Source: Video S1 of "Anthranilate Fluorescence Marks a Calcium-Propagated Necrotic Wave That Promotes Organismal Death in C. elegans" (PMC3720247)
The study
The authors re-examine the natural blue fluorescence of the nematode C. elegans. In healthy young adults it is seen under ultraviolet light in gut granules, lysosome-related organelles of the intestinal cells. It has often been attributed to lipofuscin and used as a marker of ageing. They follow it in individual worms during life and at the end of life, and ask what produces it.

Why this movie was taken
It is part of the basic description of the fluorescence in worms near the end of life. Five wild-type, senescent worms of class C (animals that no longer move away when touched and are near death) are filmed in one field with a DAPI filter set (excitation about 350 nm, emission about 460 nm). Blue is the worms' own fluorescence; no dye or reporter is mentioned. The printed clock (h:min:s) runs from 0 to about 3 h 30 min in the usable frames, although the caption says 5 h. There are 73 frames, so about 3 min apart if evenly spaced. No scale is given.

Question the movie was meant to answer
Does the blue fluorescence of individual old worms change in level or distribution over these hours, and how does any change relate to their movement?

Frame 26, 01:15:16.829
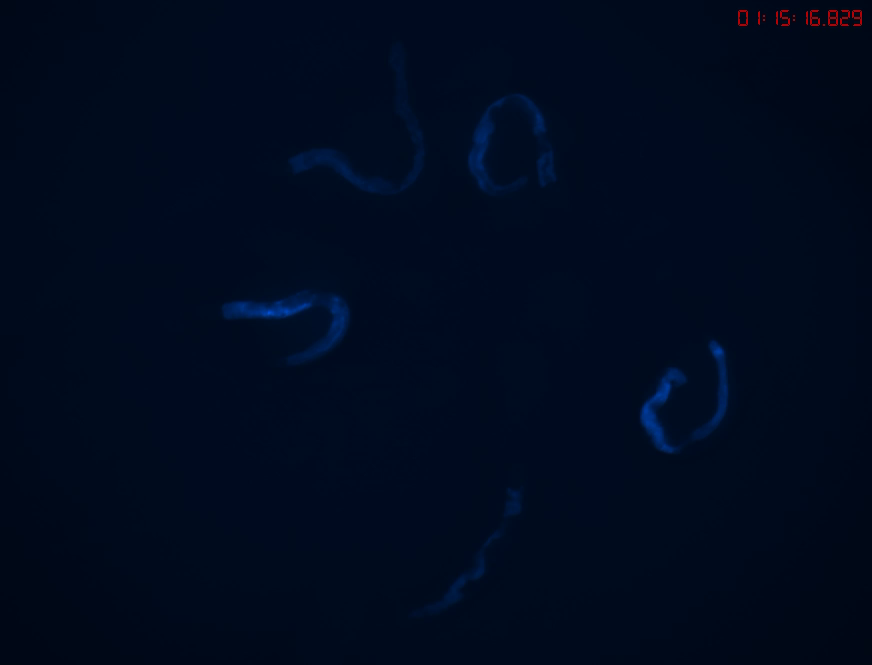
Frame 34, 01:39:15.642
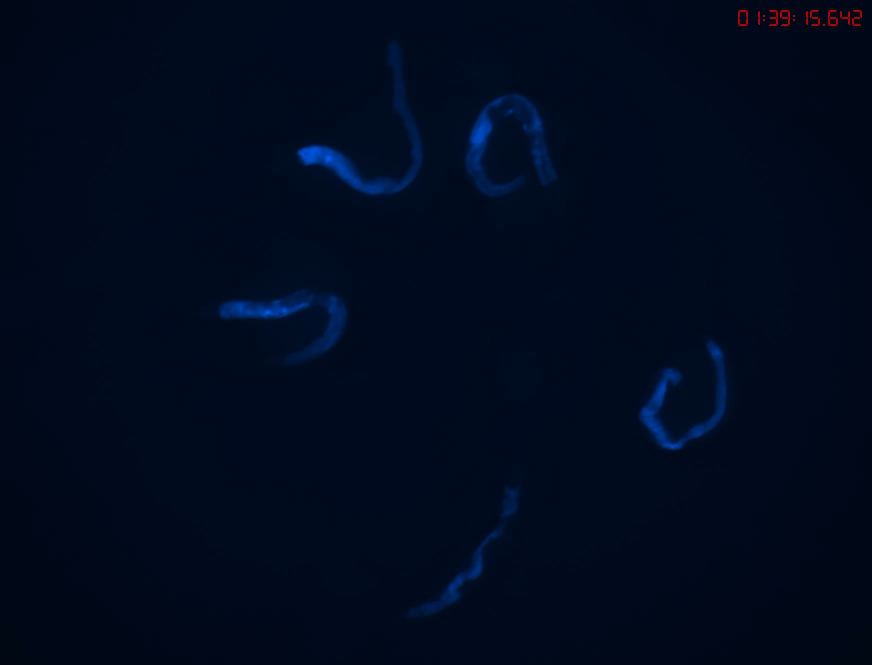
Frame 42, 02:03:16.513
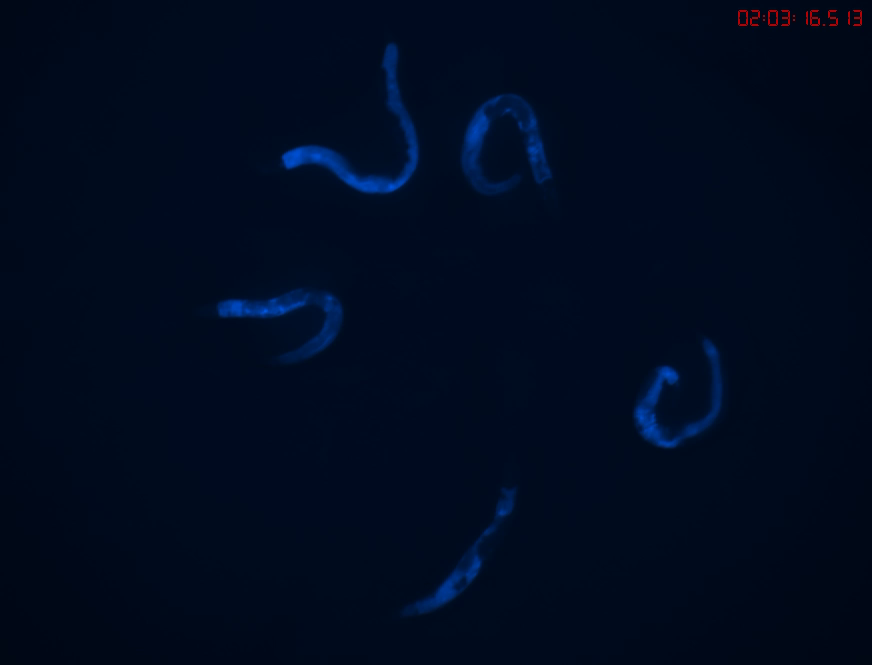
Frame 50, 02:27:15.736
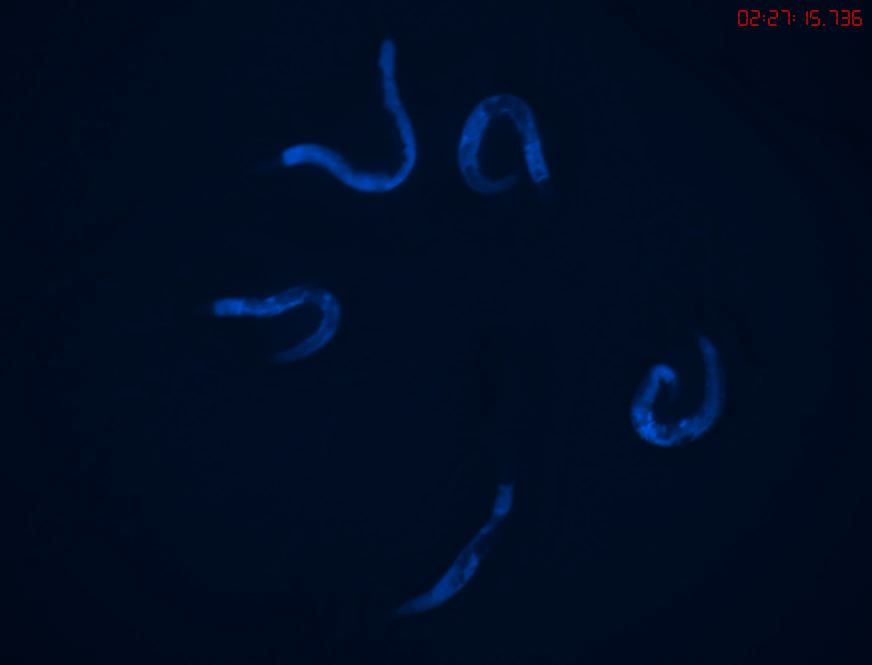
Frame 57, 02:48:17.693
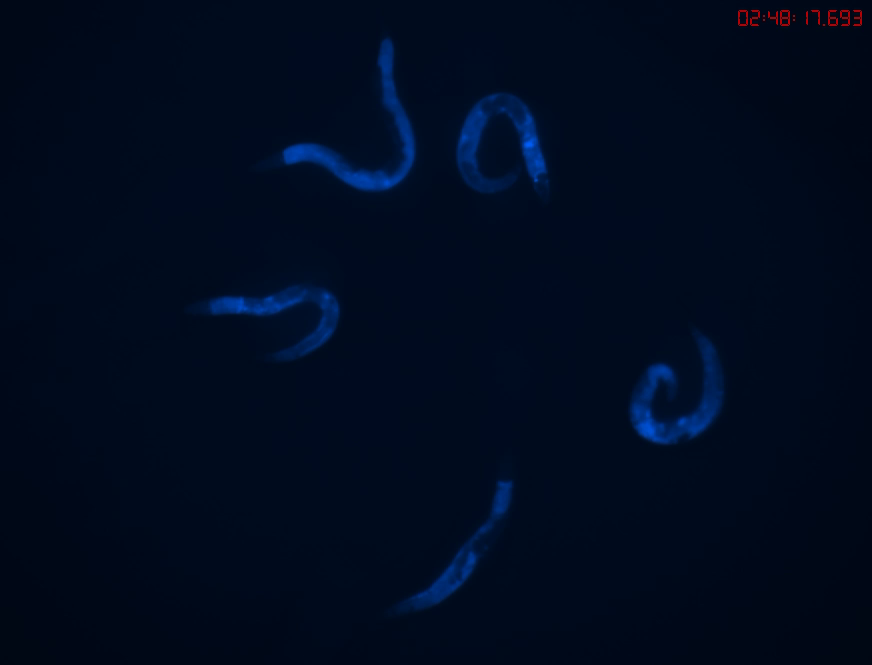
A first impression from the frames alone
Brightening sweeps along one gut as a wave from the probable anterior end to the tail. Seen: the broad end becomes the brightest region at about 1 h 36-1 h 42 min while the narrow limb lags. Over roughly 20 min the bend and then the narrow limb rise, while the broad end fades slightly. The narrow limb rises almost together along its length. Established: C. elegans gut cells are coupled by gap junctions that carry calcium waves. Inference: a cell-to-cell necrotic signal could pass along the gut, though independent granule failure at graded times would look similar.

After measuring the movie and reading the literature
Known death glow sweeps along old worm's gut
In one of five dying old worms the gut lights up blue roughly from front to tail over about 16 minutes, which is the death wave the source paper itself describes and prints, apparently with this same animal; the other four worms in the field light up in no clear front-to-tail order.

What cannot be tested comes first: this movie has no calcium signal, mutant or cell-death marker, so it cannot show that a signal passes from cell to cell. And the ordered sweep appears in only 1 of the 5 worms filmed.

In that worm, the uppermost, the observation holds. I traced the gut midline in each frame and scaled every position to its own baseline and peak. Half-rise comes at frame 32.4 in the broad end, 33.9 in the middle, 35.9 in the bend and 37.2-37.9 along the narrow limb, about 16 minutes overall. The order survives the normalisation the first reader named as a refutation test. Background is steady, sampled frames are not clipped and none is repeated.

It is not a simple wave from the tip. The first focus lies about one fifth along the lit gut, with half-rise at frame 29.8, and the tip follows. Speed is not constant: the rear half rises almost together. The broad end pulls back about 15 pixels as it jumps in brightness, though residual head movement could do that. In the four neighbours the rank correlation from probable front to rear runs from -0.32 to 0.32, and in none of the five is the first tenth of the gut earliest; these paths are rougher and their fronts are guessed.

Other movies give the expected pattern in induced deaths. In S2 two foci merge and run to the tail. In S3 lit length grows from 53 to 275 pixels at a fixed threshold; in the inx-16 mutant S4 it shrinks from 48 to 6. At a lower threshold, however, S4 grows from 54 to 134, so a weak spread may remain. S5 calcium looks anterior-first by eye.

The source paper already reports this. Its abstract states an anterior-to-posterior necrotic wave carried through INX-16, likely by calcium. Figure 2B appears by eye to print this worm, labelled A and P as the first reader guessed. Figure 3C averages 29 worms dying of old age, and Figure 6 gives the calcium and inx-16 tests under induced death. The 2018 follow-up reports that only 46% of old-age waves run front to back, with mid-body, reverse and mixed forms and coupled contraction, which accounts for the neighbours and the off-tip focus.

So the observation is confirmed for one worm, the signalling inference is only partly supported, and nothing of substance is new.

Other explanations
(1) Independent or regional failure of gut cells at different times, no cell-to-cell signal: fits 4 of 5 worms without clear order and the near-synchronous narrow half; against it, the loss of bright spread in inx-16 under heat. Not excluded here; about 30%.
(2) Body-wall contraction or pharynx impact setting off the front: for it, front retraction with the jump in this 1 worm and published coupling; against it, the first focus and rise precede the retraction, and residual head movement could give the same displacement. About 35% as a contributing trigger. Retraction may thicken tissue and add brightness, but brightness stays high after re-extension.
(3) Illumination, focus or scaling: background stable and worms reach half-rise at different times (frames 26-37). Under 3%; focus was not measured separately.
(4) Optical thickness alone: excluded as the whole cause, because order holds after scaling each position to its own range.
(5) Compression: may sharpen the tiers; does not explain the order.

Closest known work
Nearest: PMC3720247 (source, opened): same phenomenon and apparently the same animal, with the calcium and inx-16 tests the first reader proposes already done for induced death. Left over: only a single-worm kymograph.
PMC5863043 (2018, opened): in worms dying of old age 46% of fluorescence waves run front to back; the rest include tail-to-head, mid-body and mixed. It also describes a coupled contraction wave, often simultaneous with fluorescence in senescent deaths. This covers the off-tip focus, the disordered neighbours (1 of 5 ordered here, too few to compare with 46%) and the retraction. Different animals.
PMC4931842 and PMC3735983: abstract openings only, not opened; related to blue fluorescence at death.

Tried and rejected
Generality within the movie: tested by kymographs of all five worms; failed in 4 of 5. Constant front speed: rejected. Cell-sized steps: not established, no cell boundaries visible. First half-rise maps of neighbours had wrong crops; redone, then replaced by kymographs. Area above half maximum in S4 rises because the maximum falls; replaced by lit length at fixed thresholds, which still shows weak growth at the lower one. Illumination, saturation within the window and repeated frames rejected. Not run: registration of Figure 2B to the movie, focus measurement, and any test of calcium or inx-16 in old-age death, for which there is no movie.

